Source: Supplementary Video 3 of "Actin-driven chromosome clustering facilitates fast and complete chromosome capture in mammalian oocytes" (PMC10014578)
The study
The authors film live pig oocytes, used as a model for human oocytes, and image human oocytes, to study how chromosomes and the cytoskeleton behave in meiosis after nuclear envelope breakdown (NEBD), before and during assembly of the first meiotic spindle. These spindles assemble without centrosomes.

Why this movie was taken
It tests the small GTPase Ran in pig oocytes. Two oocytes are shown side by side. Left, labelled Ran WT: oocyte expressing wild-type Ran as control. Right, labelled Ran T24N: oocyte expressing a mutant Ran used to inhibit Ran. Both Ran proteins carry miRFP670, which is not displayed. Green is EGFP-MAP4 (microtubules); magenta is H2B-mCherry (chromosomes). All were expressed from injected mRNA. Each frame is a confocal Z-projection of 15 sections, 3 µm apart. The printed clock is hours:minutes, with 00:00 at NEBD, and reads 08:00 in the last usable frame; the frame interval is not stated for this movie. Scale bar 10 µm. The file opens with a text title card.

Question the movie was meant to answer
How do microtubules and chromosomes behave over time after NEBD in each of the two oocytes, and do the two differ?

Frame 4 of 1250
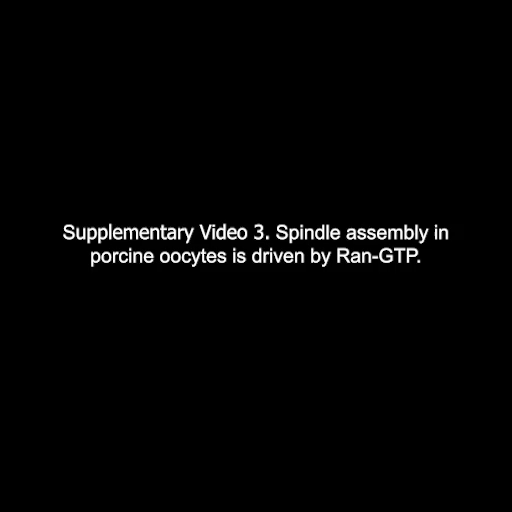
A fully grown pig oocyte holds its chromosomes inside a large nucleus until meiosis resumes. At NEBD the envelope breaks down, and the cell must gather its paired homologous chromosomes (bivalents) and build a bipolar spindle around them without centrosomes. In other systems, the chromatin-bound exchange factor RCC1 loads Ran with GTP, so Ran-GTP is concentrated around the chromosomes. There it frees spindle assembly factors such as TPX2 from importins, and these promote microtubule nucleation and organisation close to the DNA. Ran T24N binds nucleotide poorly and ties up RCC1, so it should lower Ran-GTP and weaken this chromosome-centred cue, while added wild-type Ran should leave it working.

EGFP-MAP4 will report where microtubule polymer accumulates, and H2B-mCherry where the chromosomes lie. Comparing the two oocytes asks whether microtubules still form near chromosomes when Ran is inhibited, and whether the chromosomes can still be gathered and aligned.

No oocyte is visible yet: the frame holds only a title card, which states the authors' conclusion that Ran-GTP drives spindle assembly. The state of the nucleus, microtubules and chromosomes is therefore unknown here, and that conclusion remains to be checked against the cells.

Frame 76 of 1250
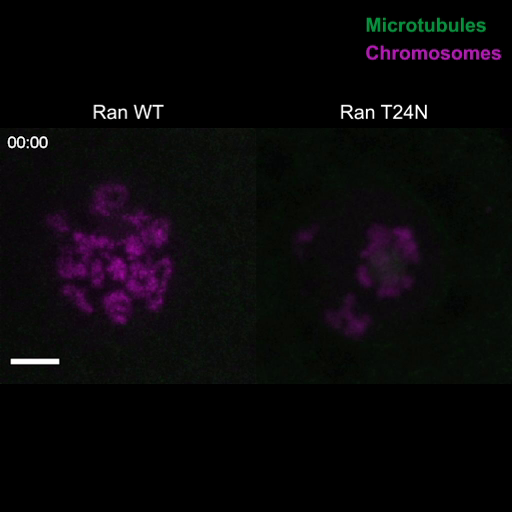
At NEBD, both oocytes hold condensed chromosomes scattered through the former nuclear region, with no organised spindle. In the Ran WT oocyte, separate masses, some loop-shaped as expected of bivalents joined at chiasmata, span roughly 29 µm. EGFP-MAP4 is still slightly weaker in the former nuclear region than in the cytoplasm, most clearly in Ran T24N. The probe has therefore only begun to enter, and any Ran-GTP cue has yet to produce a visible array.

The Ran T24N oocyte starts with a different layout: most chromosomes form a compact ring, while two smaller groups lie well apart. The weak EGFP-MAP4 signal inside the ring is a round body about 7–8 µm wide without fibres or poles. It is probably probe in the nucleolus, since other pig oocytes in this study, without mutant Ran, show chromosomes around a body labelled as the nucleolus at NEBD.

This difference cannot yet be assigned to lost spindle assembly. Those other oocytes range from fully dispersed to fully clustered chromosomes, so natural variation may explain it, although an early effect of Ran T24N is possible; later gathering must be judged against each cell's own start.

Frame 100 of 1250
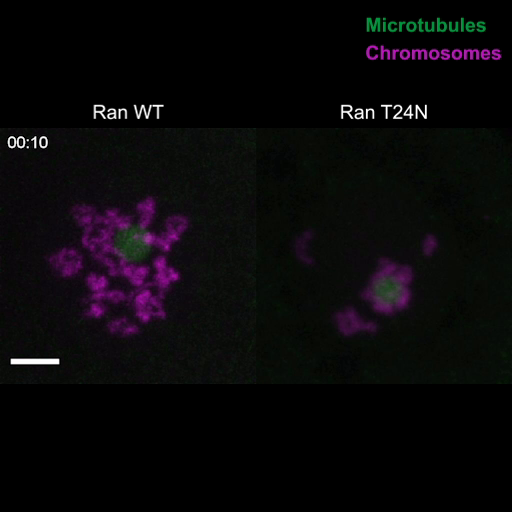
Within ten minutes of NEBD, EGFP-MAP4 concentrates in one compact body among the chromosomes of each oocyte, so this step does not separate the two Ran conditions. In the Ran WT oocyte the body is round, smooth-edged and about 8 µm wide, and it shows no asters, fibres or poles. It is most likely the nucleolar remnant taking up cytoplasmic probe as the envelope opens: other pig oocytes in this study show the same round EGFP-MAP4 body at 00:00–00:10, and where chromosomes surround it, it is labelled as the nucleolus. An early microtubule mass is a weaker alternative. The Ran WT bivalents have shifted but still span nearly 30 µm, so no gathering has begun.

In the Ran T24N oocyte, the chromosome ring has tightened around a slightly smaller, brighter body, about 7 µm wide, and three smaller chromosome groups remain apart. EGFP-MAP4 in the rest of the former nucleus now matches the cytoplasm, which fits probe entering and collecting in the nucleolus. If the core is nucleolar, its shrinkage could draw in attached chromatin without a spindle.

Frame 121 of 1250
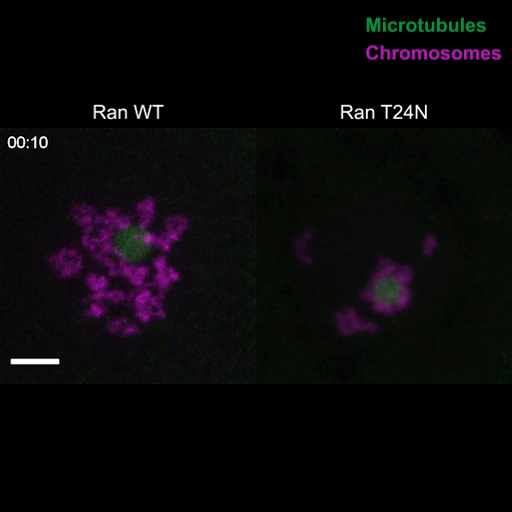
Neither oocyte has advanced: the clock still reads 00:10, and the chromosomes and EGFP-MAP4 bodies are unchanged, so this is the same time point held on screen. The stillness therefore says nothing about how stable the EGFP-MAP4 bodies are or how fast the chromosomes move, and it cannot separate early microtubule polymer from probe taken up by a nucleolar remnant. Both oocytes remain at the stage already described, with no spindle and no difference yet that can be assigned to Ran.

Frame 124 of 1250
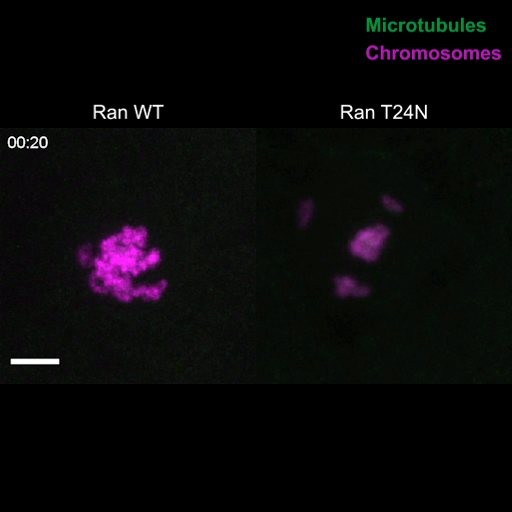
Both oocytes now draw their chromosomes together before any spindle is visible. Over ten minutes the Ran WT bivalents collapse from nearly 30 µm across into one clump of about 16–18 µm, with one chromosome still outside it. In the Ran T24N oocyte the ring closes into a solid mass, and the outlying groups remain separate, but their centres span about 19 µm instead of 26 µm, so Ran inhibition has not abolished this early gathering.

Microtubules are unlikely to be the main drivers, because EGFP-MAP4 shows no fibres or asters in either cell, although sparse polymer could escape detection. A contracting actin network is a likely alternative, although actin is not labelled here: in other pig oocytes of this study, F-actin cables surround the chromosomes as they gather, and in starfish oocytes a contractile F-actin network collects them (PMC6080919). The round EGFP-MAP4 body disappears in both oocytes. The signal left over the Ran T24N chromosomes is similarly proportioned to H2B-mCherry on most of the groups, so it is probably spill-over rather than polymer. The loss fits a dissolving nucleolus better than a growing spindle seed.

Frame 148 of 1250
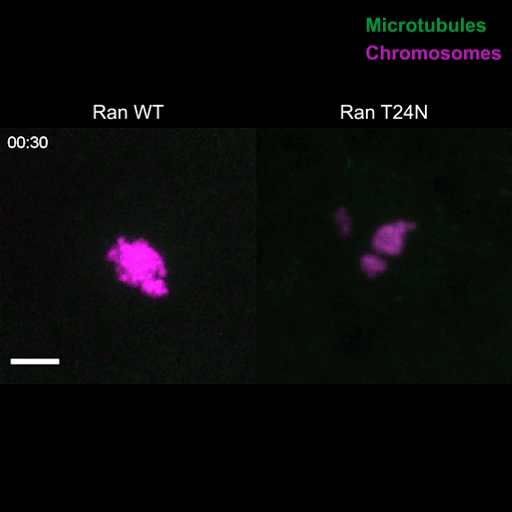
Both oocytes keep gathering their chromosomes without a visible spindle. In Ran WT, the outlying chromosome joins the clump, whose gaps close into a dense mass about 15 by 9–10 µm, so individual bivalents can hardly be told apart.

In Ran T24N, the groups move inward from different sides. One now forms a protrusion on the central mass, a second nearly touches it, and the third remains about 10 µm from its centre instead of 14 µm. This convergence, at roughly 0.4 µm per minute, shows that gathering continues under Ran T24N. It also goes beyond what chromatin collapsing around a shrinking nucleolus could explain, since detached groups are moving too.

EGFP-MAP4 shows no fibres linking the groups, only faint specks in the Ran T24N cytoplasm. This does not prove that microtubules are absent: fixed pig oocytes in this study, about 30 minutes after NEBD, have microtubule loops around the cluster and a cytoplasmic meshwork that this live probe may miss. A contracting network, probably actin, still fits the shared inward movement. Gathering would bring the bivalents within reach of a later spindle; whether Ran is needed to build one is still untested.

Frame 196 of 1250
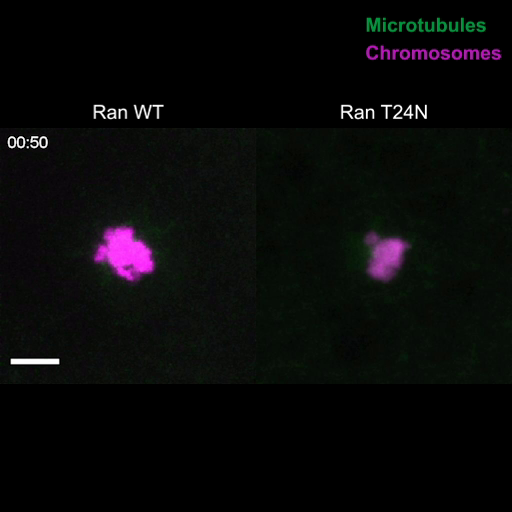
Both oocytes finish gathering their chromosomes, and visible microtubule polymer probably begins to appear around them. In Ran T24N the three groups become one mass by 00:40. The farthest group closes from about 10 µm to 6–7 µm from the centre, then to about 5 µm, leaving a small knob on a mass about 10 µm across. Gathering therefore reaches completion, or nearly so, with Ran inhibited, which strengthens the case for a Ran-independent mechanism, probably actin-based.

In Ran WT the clump shortens from about 15 to 12–13 µm and changes outline, with a small gap opening at one edge, so its bivalents are still shifting within it. A faint EGFP-MAP4 haze appears beside it at 00:40 and extends into thin wisps by 00:50, as expected if nucleation is starting near chromatin; spindle assembly is marked as starting at 00:40–01:00 in other pig oocytes of this study. The haze beside the Ran T24N mass is about as strong as the one around Ran WT at both times, so weak polymer may form there too. Neither cell has poles, and the signals show no Ran effect yet.

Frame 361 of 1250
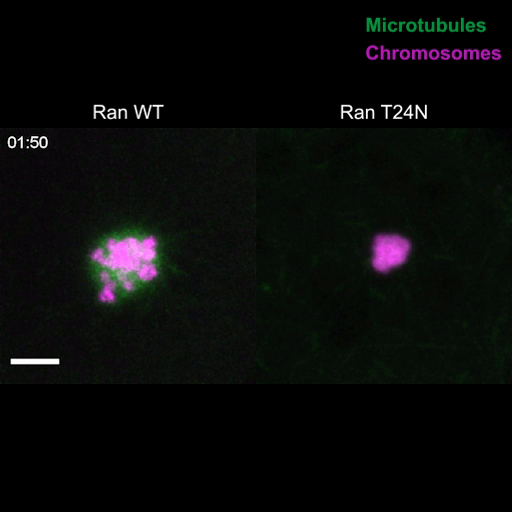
The two oocytes now diverge: Ran WT builds microtubules around its chromosomes, while Ran T24N does not. In Ran WT, EGFP-MAP4 wisps surround most of the clump by 01:00–01:10, unevenly, while the chromosomes keep compacting to about 11 µm at 01:20. EGFP-MAP4 then spreads around and between the bivalents, brightening faster from 01:30. This fits nucleation promoted by Ran-GTP at chromatin, followed by amplification. The mass is still apolar, with short fibres at its edge. As polymer fills the gaps, the clump reopens to about 17 by 12 µm by 01:50 and separate bivalents reappear, probably pushed or pulled apart by growing microtubules and motors.

In Ran T24N, the last knob merges by about 01:10 and the chromosomes compact to about 8–9 µm, with no EGFP-MAP4 shell. The haze beside this mass fades from 00:50 to 01:20, while the Ran WT halo more than doubles, so it was not the start of sustained assembly. Faint filaments in the Ran T24N cytoplasm suggest that polymer can still form, so what is missing is the chromosome-centred array. Delay, rather than a block, remains possible.

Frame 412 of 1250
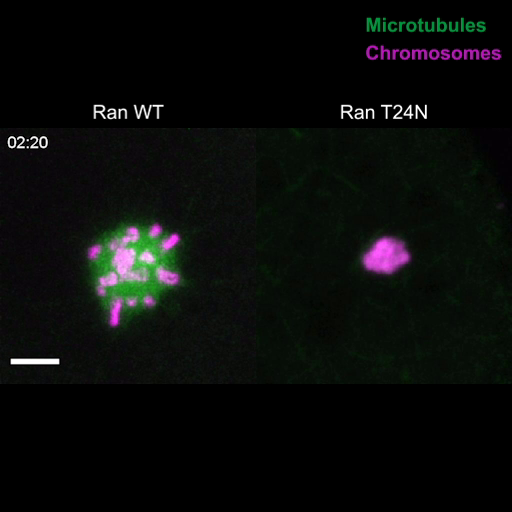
The Ran WT oocyte is turning its chromosome clump into a microtubule mass that carries the bivalents outward. EGFP-MAP4 fills the gaps from 02:00 and brightens steadily to 02:20, while the chromosome spread widens from about 14 to about 20 µm on average. Many bivalents now sit at the rim, although a central group persists and may lie above or below the mass in this projection. Two outer bivalents become radial rods about 4–6 µm long, consistent with motor forces on arms or kinetochores, though reorientation could also explain their shape. In mouse oocytes, a growing microtubule ball similarly carries chromosomes to its surface. A dense microtubule band has formed between bivalents, but no poles have.

In Ran T24N, the chromosomes remain one lobed mass whose projected area hardly changes; it only lengthens from about 9 to 10 µm, without an EGFP-MAP4 shell. Faint cytoplasmic filaments persist, so polymerisation is not globally blocked. The failure to disperse suggests that the Ran-dependent array normally reopens the clump. Thirty more minutes without assembly make a short delay less likely.

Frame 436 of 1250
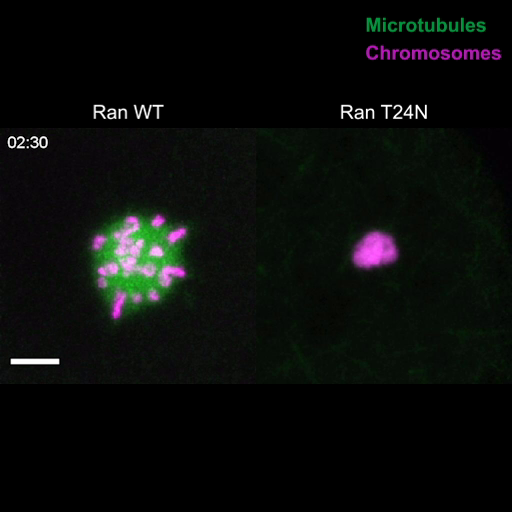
The Ran WT oocyte now resolves its remaining central chromosome group into separate bivalents, as EGFP-MAP4 fills the gaps between them. The outer bivalents hold a spread of about 20 µm, so individualisation continues inside the mass while outward expansion has slowed over these ten minutes. Microtubule growth and motors probably separate the central bivalents, though reorientation within the projection could also make some easier to resolve. On one flank, a loop-like bivalent gives way to a radial rod beside a second small mass, adding to the rods already at the rim; the rods may be bivalents under tension. EGFP-MAP4 is now more even across the mass, with the earlier dense band less distinct and still no poles.

In Ran T24N, the chromosomes remain one mass of about 10 by 8 µm, now with a shallow cleft, and still lack a microtubule shell. The mass shifts by roughly 2–3 µm, but the oocyte edge moves the same way, so whole-cell drift is more likely than directed chromosome transport.

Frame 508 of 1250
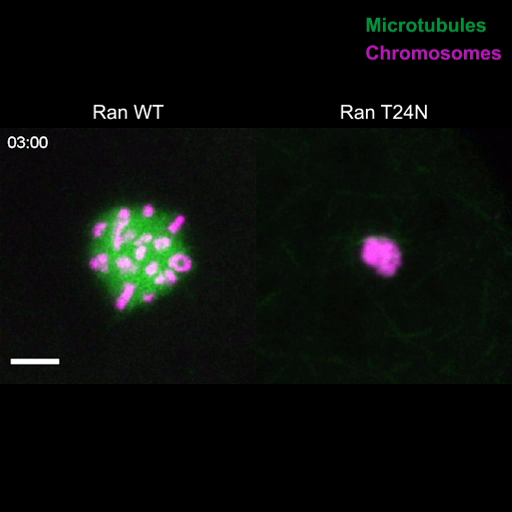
The Ran WT oocyte finishes opening most of its central chromosome group, so bivalents now lie apart within an EGFP-MAP4-rich mass. Their overall spread stays near 21 µm on average, which means sorting continues inside an array that has almost stopped expanding. On one flank, a rod opens by 02:50 into a clear ring about 5 µm wide, the shape expected of homologues joined by two chiasmata. Some rods may therefore be rings seen edge-on, which weakens my earlier reading of them as bivalents under tension. Microtubules and motors probably turn the bivalents, but stable end-on attachment to two poles is unlikely, since the mass is still rounded and shows no poles.

In Ran T24N, the chromosomes stay in one lobed mass about 8–9 µm across. Cytoplasmic filaments become slightly clearer, and by 02:50–03:00 a few fine ones lie against the mass. They could be weak residual nucleation or passing cytoplasmic microtubules, but they neither build a shell nor separate the bivalents.

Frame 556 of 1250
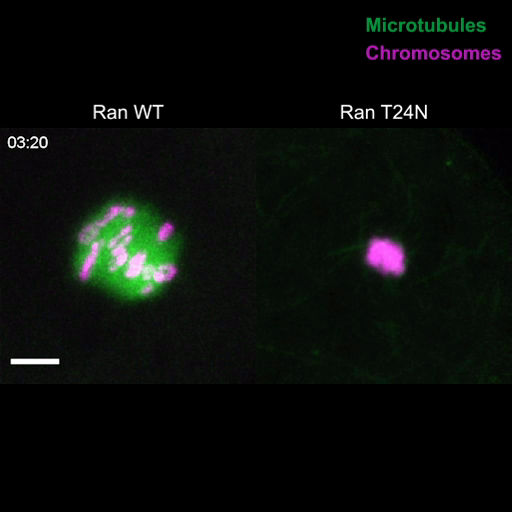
The Ran WT oocyte now begins to give its microtubule mass an axis. At 03:00 the bivalents point in various directions and many sit at the rim; by 03:10 several lie roughly parallel, and by 03:20 most of the elongated ones share one direction. Many also form a loose oblique band across the mass, leaving chromosome-poor, EGFP-MAP4-rich regions on either side. Microtubules are probably being sorted into antiparallel arrays by motors such as kinesin-5, pulling bivalents into line. This coherent orientation revives the tension reading of the rods, although rotation of the mass could contribute to the new view. The mass remains rounded, about 20–22 µm across, without focused poles, and some bivalents still lie off the band, so bipolarity is only emerging.

In Ran T24N, the chromosomes remain a single 8–9 µm mass. Fine filaments reach one side by 03:20, but they neither form a shell nor open the mass, so no comparable axis can develop.

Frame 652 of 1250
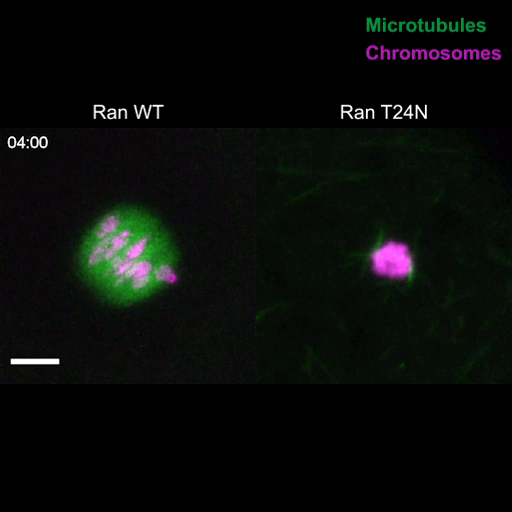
The Ran WT oocyte now lines up its bivalents across the emerging spindle axis. The quickest change comes by 03:30, when the bivalents lying off the band are no longer separate from it; afterwards the band, end bivalent included, shortens from about 22 to 19 µm. Most elongated bivalents lie crosswise to it, as expected if homologous kinetochores are pulled toward opposite sides. EGFP-MAP4 streaks run the same way between them, consistent with parallel microtubule bundles, though chromosomes excluding the probe could add to the pattern. At 03:30 the array is wider along the band than across it, about 22 by 18 µm, then rounds to about 20 µm, so it is a short, broad bipolar array without focused poles. One bivalent remains at the band's end, partly beyond the microtubule mass.

In Ran T24N, EGFP-MAP4 fibres now gather against the chromosome mass, so my earlier view that a chromosome-centred array is missing was too absolute. From 03:40 they form bundles about 5–7 µm long on two roughly opposite flanks, with shorter fibres radiating around. They could reflect residual Ran-GTP, a Ran-independent pathway such as the chromosomal passenger complex, or capture of cytoplasmic microtubules. The mass stays about 8–9 µm across, so these fibres do not yet separate or align its bivalents.

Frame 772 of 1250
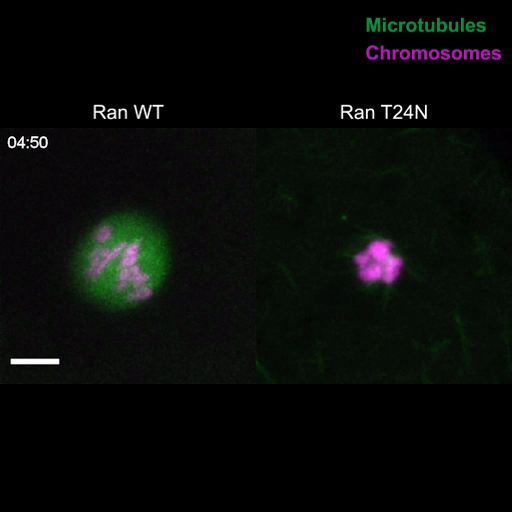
The Ran T24N oocyte concentrates microtubules on opposite flanks of its chromosome mass, then begins to loosen it, nearly three hours after Ran WT did. The two opposed EGFP-MAP4 bundles persist through 04:10–04:30. One condenses into a bright focus at 04:20, and both fade by 04:40. This looks like a brief, weak attempt at two-sided organisation, but no fibres can be seen bridging the sides. The clump becomes lobed by 04:30 and a rosette with deep clefts by 04:40–04:50, widening only from about 9 to 10 µm. Residual microtubules may be prying groups of bivalents apart, though rotation or changing chromosome condensation could also expose the lobes. Without a dense array, the bivalents stay joined in one cluster. Ran inhibition therefore leaves weak, late activity rather than none.

In Ran WT, the outlying bivalent closes on the end of the band, parts briefly at 04:30 and lies inside the microtubule mass by 04:50, consistent with late congression by motors or kinetochore attachment. The band shortens from about 19 to 17 µm. Alignment is still dynamic: at 04:50 the bivalent at the opposite end looks round and separate. From 04:20 the array is slightly longer across the band than along it, about 20 by 19 µm, so it lengthens a little along its axis, without focused poles.

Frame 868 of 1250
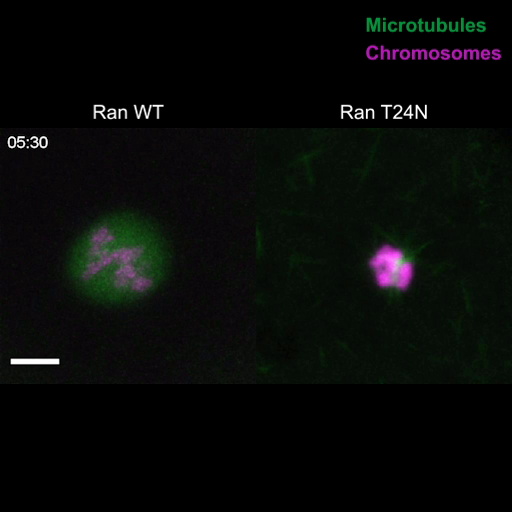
The Ran T24N oocyte now gathers microtubules into one side of its chromosome cluster. A fibre about 14–15 µm long lies along that flank at 05:10. By 05:20 EGFP-MAP4 fills the adjoining cleft, persisting at 05:30 with short fibres fanning outward. The cluster may have captured cytoplasmic microtubules, which are also longer and clearer, or weak local nucleation may be feeding the cleft. Either would give residual motors something to pull on, but the cluster stays about 9–10 µm across, so they have not separated the bivalents. This persistent signal supports weak, late assembly, though no poles form.

In Ran WT, the bivalents keep shifting within a band that is less orderly at 05:30, with a central group lying crosswise, and that shortens slightly to about 16 µm. Attachments are probably still being corrected, although rotation could alter the view. The microtubule mass stays slightly oval, about 21 by 19 µm, with its long axis crosswise to the band, as expected along a spindle axis, but without focused poles. EGFP-MAP4 and H2B-mCherry dim together, so bleaching or depth may explain this better than polymer loss.

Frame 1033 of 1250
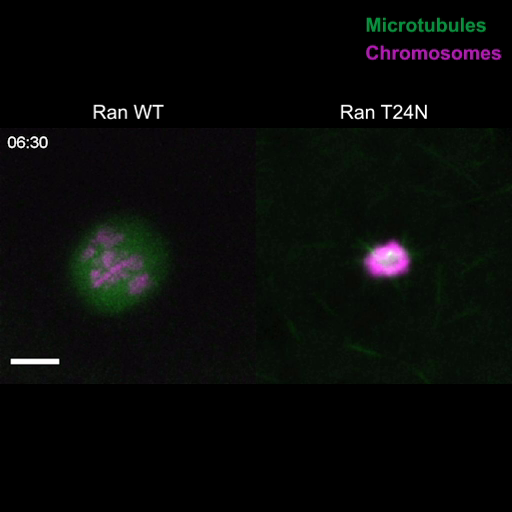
The Ran T24N oocyte now builds up microtubules inside its chromosome cluster. EGFP-MAP4 sits mainly in the side cleft until 05:50. From 06:00 it spreads through the centre, and by 06:20–06:30 it forms a bright core ringed by chromosomes, with short fibres projecting between the lobes. Captured or weakly nucleated microtubules are probably being drawn inward and bundled by motors, giving a small monopole-like array. A tiny spindle viewed end-on, or polymer lying above or below the chromosomes, could look similar in projection. The cluster stays about 9–10 µm long and its deep clefts close by 06:20, so this polymer arranges bivalents around a core without dispersing them. Ran inhibition thus leaves a slow, small-scale assembly rather than none.

In Ran WT, the bivalents keep rearranging within the broad band, now about 15 µm long. By 06:30 several elongated ones again lie parallel and crosswise to it, but gaps separate them and groups remain at both ends, so alignment is unstable. The array keeps its slightly oval shape, about 21 by 18–19 µm, with the long axis still crosswise to the band. That hour of constant orientation fits a broad spindle with a maintained axis, although focused poles are still not visible.

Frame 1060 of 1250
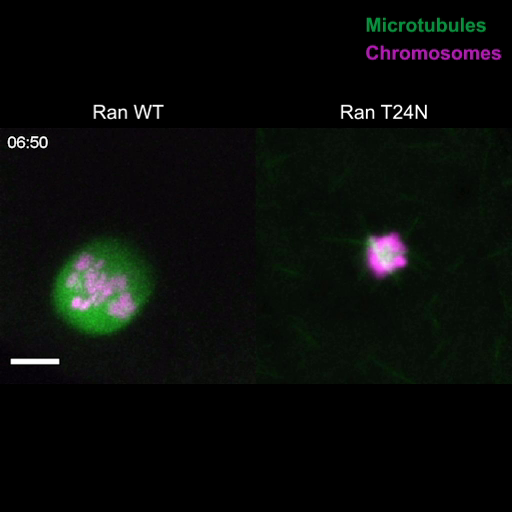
The Ran T24N oocyte extends its small microtubule array out of the chromosome core. By 06:40 short fibres radiate between the lobes. By 06:50 EGFP-MAP4 stretches from the centre to one corner of the cluster, where a fibre reaches about 9 µm into the cytoplasm. Motors may be bundling captured or weakly nucleated microtubules toward that corner, making a lopsided, monopole-like array, although rotation could give the same view. The cluster becomes more angular but stays about 8–9 µm across, so its bivalents remain together.

In Ran WT, the long crosswise row of bivalents at 06:40 gives way by 06:50 to an irregular central group, with masses still at both ends, so alignment remains unsettled. The whole array moves about 5–6 µm between these times, probably carried with the oocyte or its cytoplasm, and stays slightly longer across the band, without focused poles. EGFP-MAP4 and H2B-mCherry brighten together, which suggests a depth change and makes bleaching a poorer explanation for their earlier dimming.

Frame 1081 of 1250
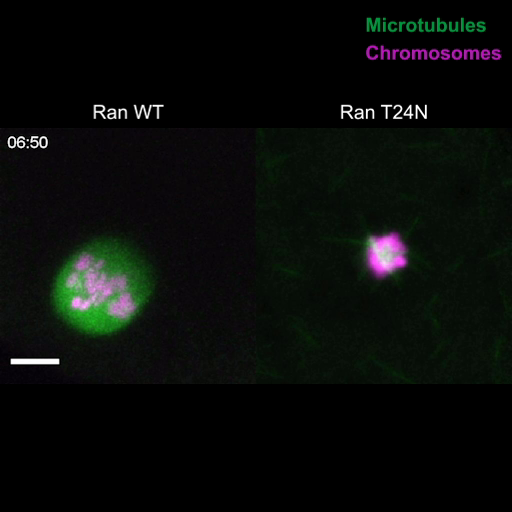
Neither oocyte has moved on: the clock still reads 06:50, and the chromosomes and EGFP-MAP4 arrays are unchanged, so this is the same time point held on screen. The stillness therefore does not show that either array has reached a steady state, nor that Ran WT alignment has settled. The Ran WT bivalents remain an irregular central group with masses at both ends of a rounded array without poles. The Ran T24N chromosomes remain one small cluster around an EGFP-MAP4-rich core that extends toward one corner. Whether that lopsided extension persists, as expected of a monopole-like array, or was only a passing view of a rotating cluster, has to wait for the next time point.

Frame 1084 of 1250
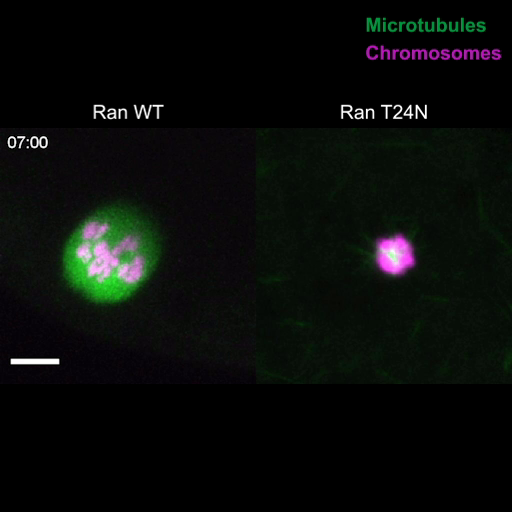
The Ran T24N oocyte does not keep its microtubules drawn out toward one corner. By 07:00 EGFP-MAP4 again forms a small central core, with thin streaks between the chromosome lobes and short, faint fibres fanning beyond the cluster, mostly on one side. The lopsided extension at 06:50 was therefore short-lived or a passing view of a rotating cluster, so it is no longer evidence for a stable pole. The core itself persists, and the cluster rounds up at about 8 µm, which suggests weak microtubules that turn over or are rearranged without generating enough force to separate the bivalents.

In Ran WT, the bivalents regroup within an array still about 20–21 µm across. The pair beside the central group is no longer separate and has probably joined it, while wider gaps isolate the groups at both ends. Motors and changing kinetochore attachments could drive this, although rotation may contribute. The whole array moves about 7 µm, probably carried by the oocyte or its cytoplasm, and still has no poles.

